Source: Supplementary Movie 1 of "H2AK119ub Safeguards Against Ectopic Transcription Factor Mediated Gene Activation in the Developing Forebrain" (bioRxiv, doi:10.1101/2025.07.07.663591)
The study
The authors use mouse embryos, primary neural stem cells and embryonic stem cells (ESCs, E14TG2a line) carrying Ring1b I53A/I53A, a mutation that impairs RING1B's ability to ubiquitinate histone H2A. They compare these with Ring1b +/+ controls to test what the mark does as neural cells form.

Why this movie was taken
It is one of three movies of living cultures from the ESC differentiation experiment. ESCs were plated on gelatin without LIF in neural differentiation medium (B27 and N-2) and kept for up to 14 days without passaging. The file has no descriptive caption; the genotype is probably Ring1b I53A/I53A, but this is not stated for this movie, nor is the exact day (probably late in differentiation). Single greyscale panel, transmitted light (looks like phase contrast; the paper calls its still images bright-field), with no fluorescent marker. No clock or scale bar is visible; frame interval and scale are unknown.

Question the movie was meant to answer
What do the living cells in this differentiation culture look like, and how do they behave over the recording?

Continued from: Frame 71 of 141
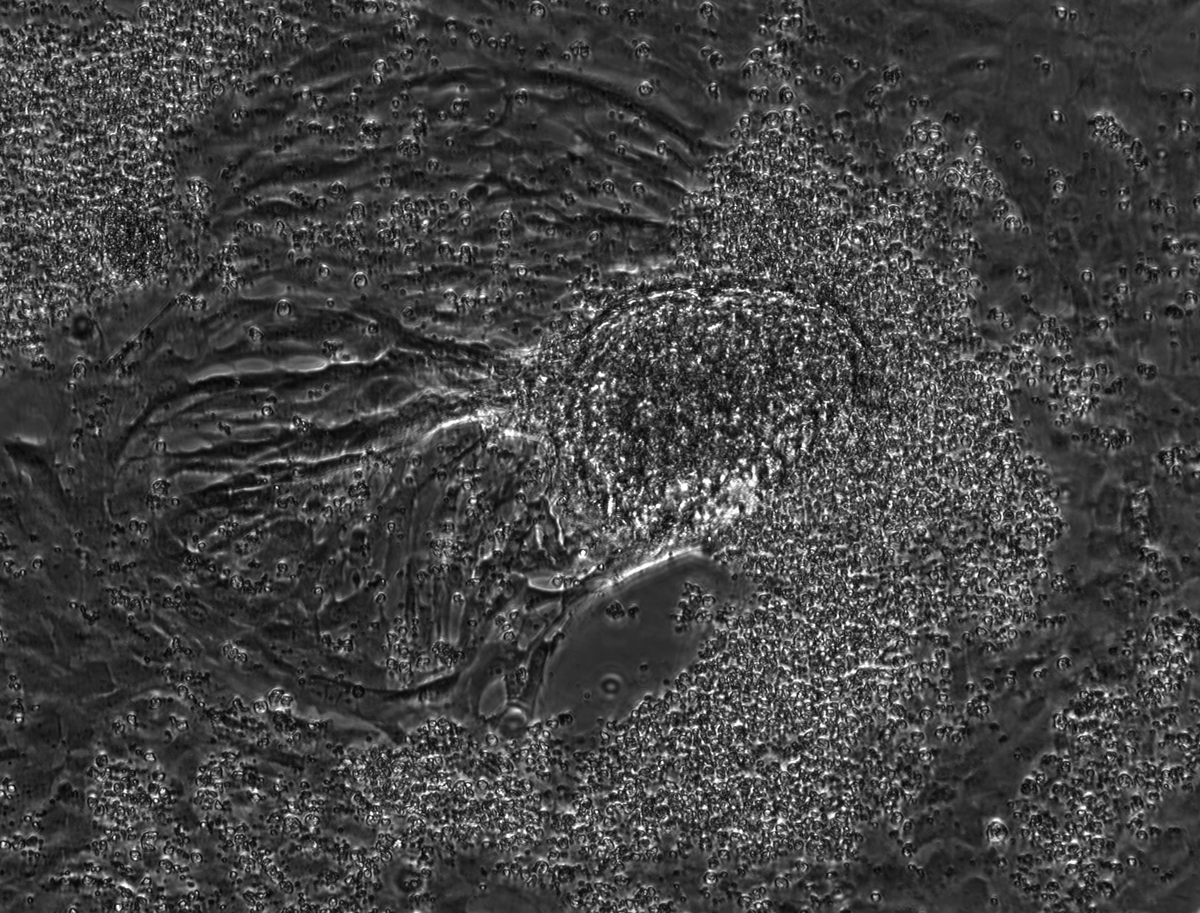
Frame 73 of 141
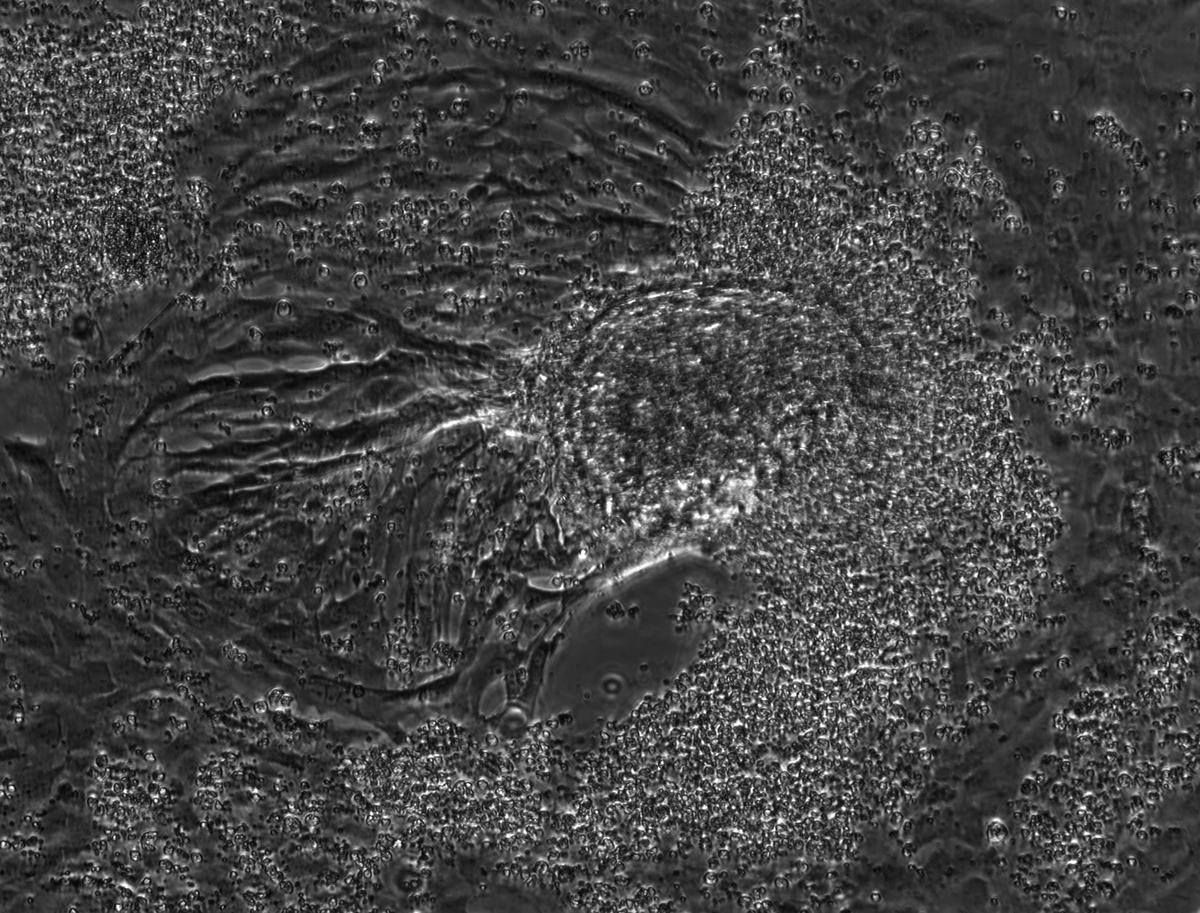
The tissue has begun a second contraction, the repetition that was missing until now. It was still at rest one frame earlier; now the mound's interior and the carpet beyond its far side smear into streaks that run roughly toward the converging bundles, because this tissue moved during the exposure. The bundles blur slightly too, while distant cells stay sharp, so the stage did not jolt. As before, the pull is sudden, and almost none of the final shortening has been reached.

Firing again after relaxation and a silent phase strongly favours excitable, muscle-like cells over a one-off release of tension. Probably a calcium rise spreads through coupled cells, or through long multinucleate ones, and switches on myosin almost together. The two onsets are 44 to 45 frames apart, which fits a slow pacemaker, but one interval cannot prove rhythm; regular firing predicts another near frame 117 or 118. Cardiac, skeletal and smooth-muscle types remain open. Contractile cells in a neural protocol fit poorly silenced non-neural genes, yet neurally induced human pluripotent cells have also yielded spontaneously contracting skeletal myotubes (PMC4672046), so the genotype and a control are needed to link this to H2AK119ub.

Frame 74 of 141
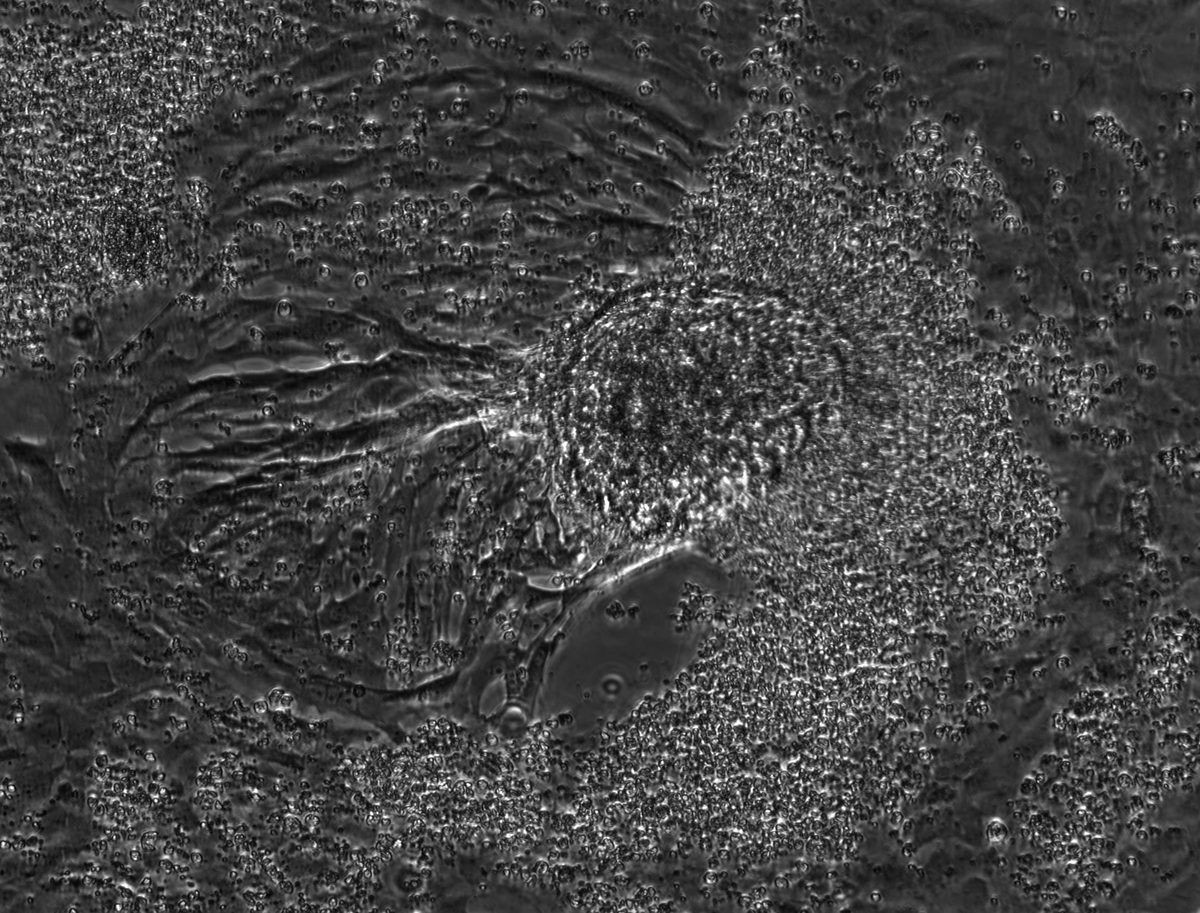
The tissue has now visibly shortened, so the second contraction follows the same course as the first: the mound's far side is drawn toward the converging bundles, the tip of the concave margin shifts with it, and the elongated cells beside the mound are pulled a smaller distance toward it. A patch of elongated cells farther off moves again as well, across a nearly still belt, which suggests that some of these cells contract together with the mound. Distant cells hold still. The repeat of the same two-sided pattern suggests that the same contractile cells act each time, with the greatest shortening at the mound's bundle-facing edge.

The part of the mound nearest the bundles has regained much of its sharp texture and has essentially finished moving, while the far rim and the carpet beyond are still smeared, with about a fifth of their travel to go. Motion therefore ends near the junction before it ends in the tissue farther out, as expected if force passes outward through compliant matrix and cell contacts. A contractile wave spreading outward could look similar. The first event's strongest streaks lasted only one frame, but this difference may reflect when the exposure fell. Relaxation should come next.

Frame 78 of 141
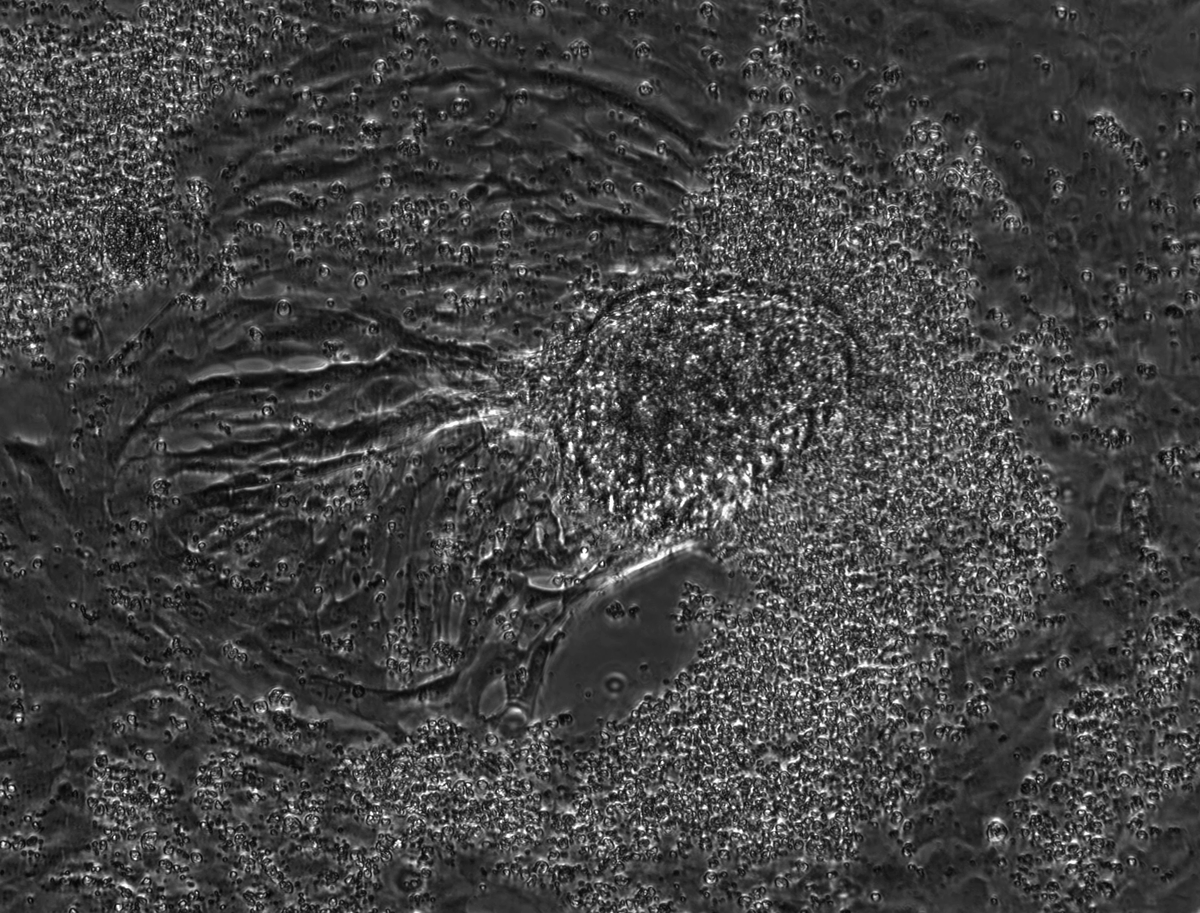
The second contraction reaches its peak and is already half undone by the end of this interval. The carpet beyond the mound's far side loses its streaks within one frame, when the far rim stands farthest inward. The rim holds for about a frame, then moves back outward and has recovered roughly half its displacement by frame 78. The tip of the concave margin recovers in step with it, and the elongated cells beside the mound slide back from their smaller inward displacement. This fast pull, brief peak and prompt return repeat the first event, as expected if each trigger runs a similar cycle: myosin engages, calcium is probably cleared, and stretched matrix draws the tissue back.

The mound's bundle-facing edge again relaxes first, moving away from the bundles and slightly past its resting place while the far rim is still drawn in. The junction has therefore released while the mound's body remains shortened, as in the first event. That order argues against the mound being only a passive load towed by cells at the junction: some contractile cells probably lie within it, activated or released later than those at its edge.

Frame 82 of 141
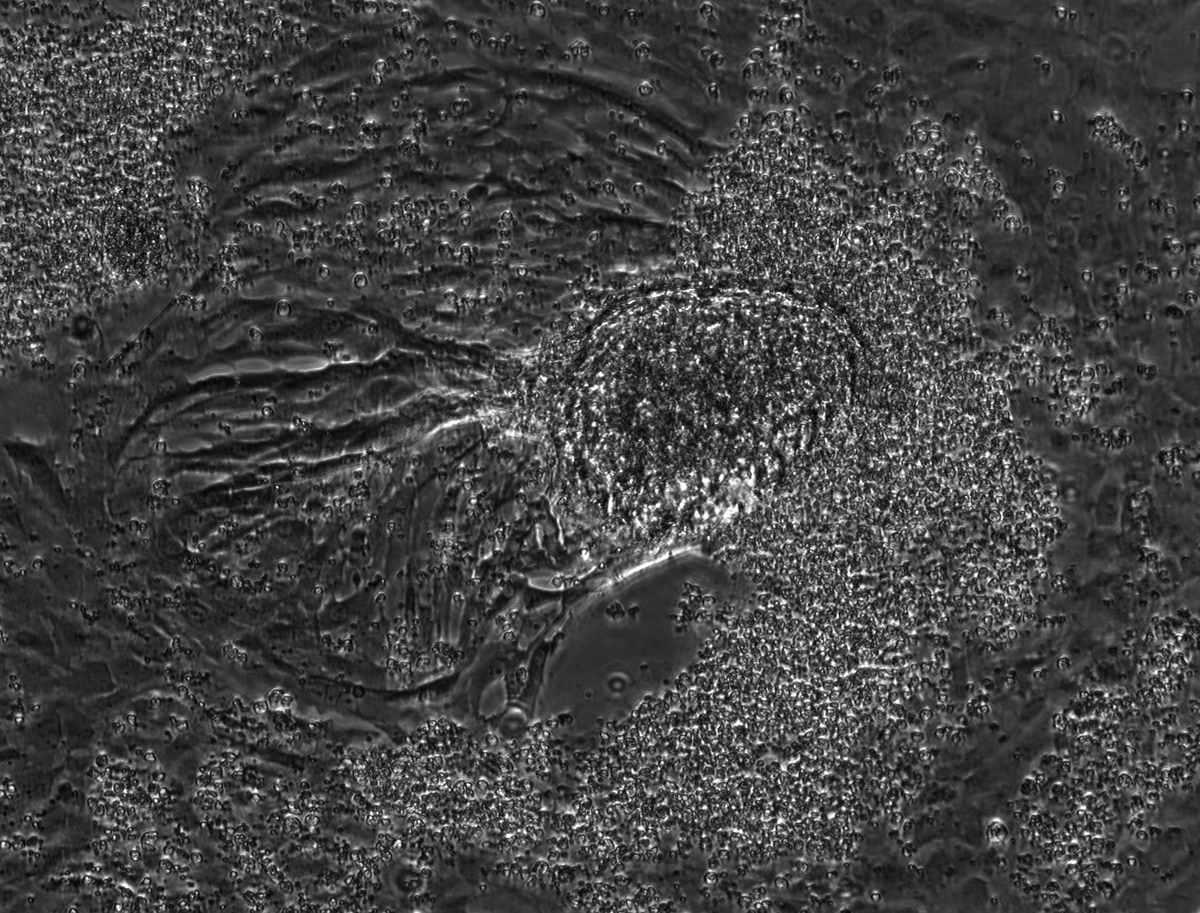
The mound completes most of its second relaxation, recovering from about half to more than nine-tenths of its far-rim displacement in four frames. The outward movement is fastest at the start and slows to a creep by frame 82, with no streaking in the carpet beyond. The tip of the concave margin follows in step, and the bundles settle back over the last small distance; distant cells hold still. Force is therefore probably falling quickly as calcium is cleared and cross-bridges detach, while stretched matrix and neighbouring cells pull the tissue back and then settle more slowly.

The mound's near edge, which had swung past rest, returns toward the bundles while the far rim moves away from them. The mound is therefore re-lengthening along its axis, the reverse of the shortening left in its body after the junction let go.

The recovery closely matches the first event's time course, supporting a repeatable contraction cycle. It does not tell cardiac, skeletal and smooth muscle apart, nor show whether the next trigger will be regular.

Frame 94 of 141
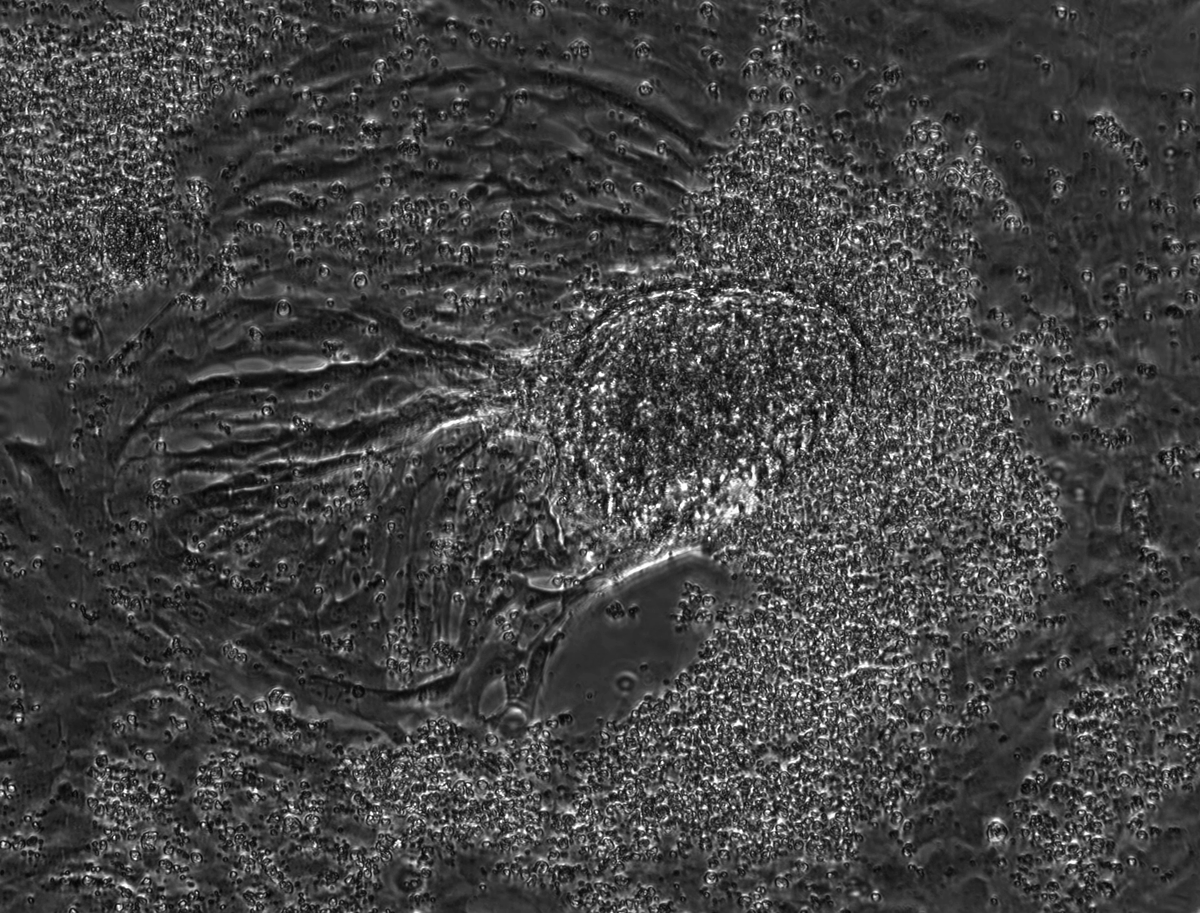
The mound is finishing its second relaxation and coming back to rest. Its gap-facing refractile cells and far rim creep outward at most a little further early on, then hold within the flicker, and the concave margin and converging bundles stay put. Most active force has therefore probably decayed, with stretched matrix and cell adhesions again balancing resting tension. About 21 frames after onset, this matches the first cycle, which had levelled off by 27 frames at the latest, so the same contractile cells probably run a similar cycle each time.

The loose body in the gap keeps drifting the same way beside the still margin, as it did between contractions, so weak fluid flow remains its likely driver.

The tissue shows no tear or lasting deformation, as expected if its recoil is largely elastic. This quiet phase cannot distinguish a slow pacemaker from sporadic firing, and the muscle type remains unresolved.

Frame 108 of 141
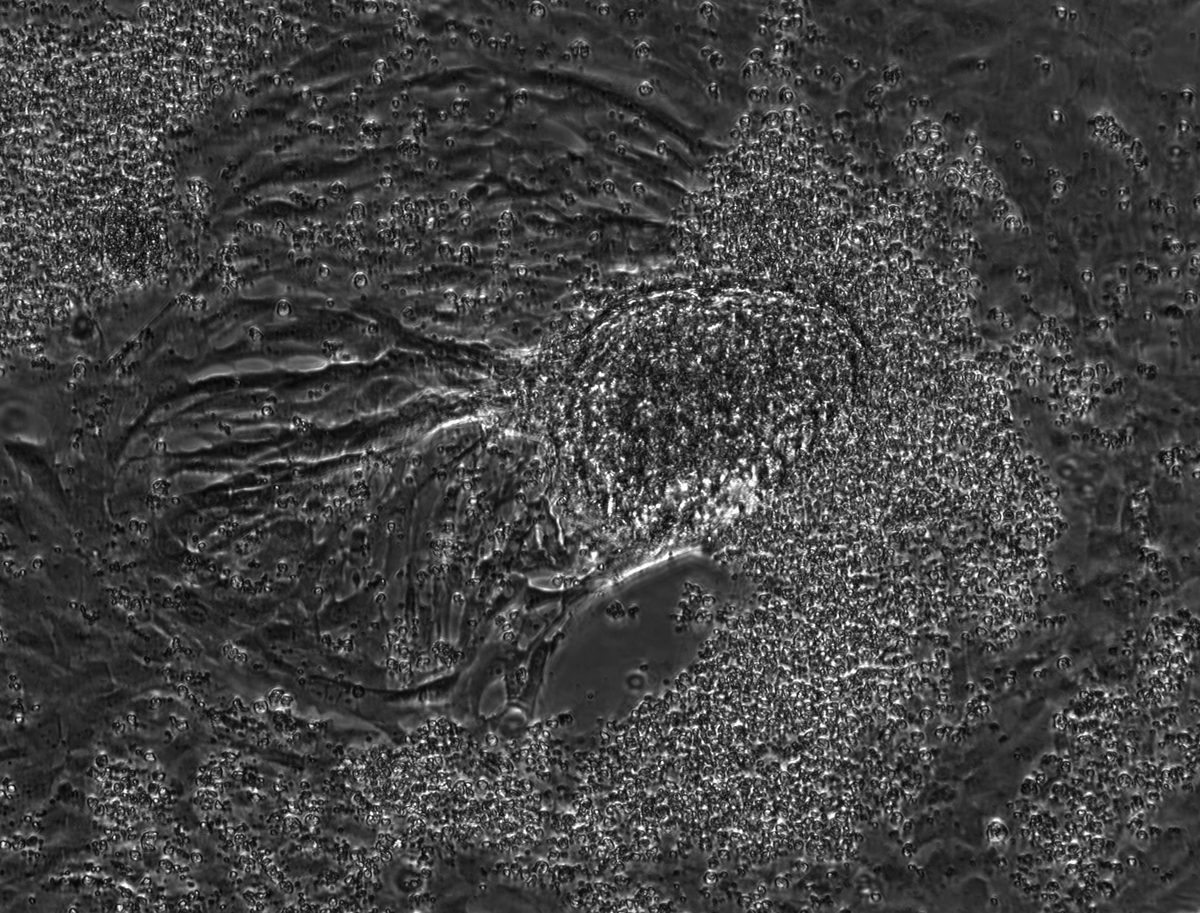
The mound stays at rest, with its contractile cells silent since the second relaxation levelled off. Its far rim, its gap-facing refractile cells, the converging bundles and the concave margin hold position within the flicker, so resting tension and elastic pull probably remain balanced. Low-level myosin activity too weak to move the tissue would look the same.

This quiet does not yet test rhythm. Only 35 frames have passed since the second onset, fewer than the 44 to 45 that separated the two contractions, so a slow pacemaker should still be silent now. Sporadic firing also allows the pause; a contraction near frame 117 or 118 would favour the pacemaker.

The loose body in the gap has crept further in the same direction beside the still margin, and a blurred, out-of-focus body has drifted into view beyond the far ends of the bundles, probably floating above the cell layer. Both fit weak movement of the medium, independent of contraction. No cell visibly divides or migrates.

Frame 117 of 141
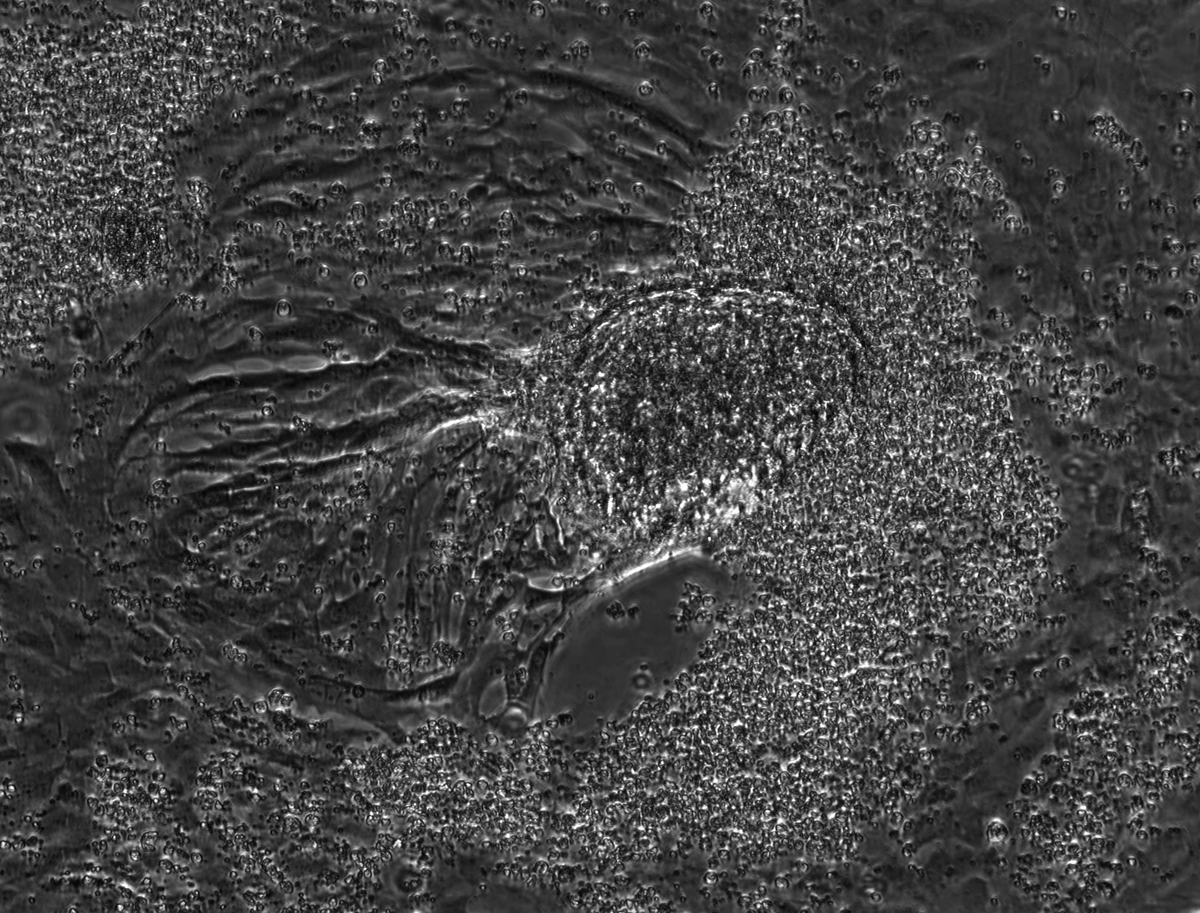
The mound is still at rest, at the moment when a regular pacemaker would be about to fire again. Its far rim, gap-facing refractile cells and the tip of the concave margin hold position, and neither the mound nor the carpet shows the streaking that marked both earlier onsets. It is now 44 frames since the second onset, and the first two onsets were 44 to 45 frames apart, so the contractile cells have not fired early and an exactly fixed period is still possible.

A few frames' delay would not rule out a pacemaker either, because spontaneous firing often varies from cycle to cycle as membrane potential or calcium release reaches threshold at slightly different times. If the quiet continues well past this point, sporadic triggering becomes the better reading. Fatigue or damage could also silence the cells, but nothing visible indicates either.

The loose body in the gap and the out-of-focus body beyond the bundles both creep slightly the same way while attached tissue stays still, which supports weak flow of the medium.

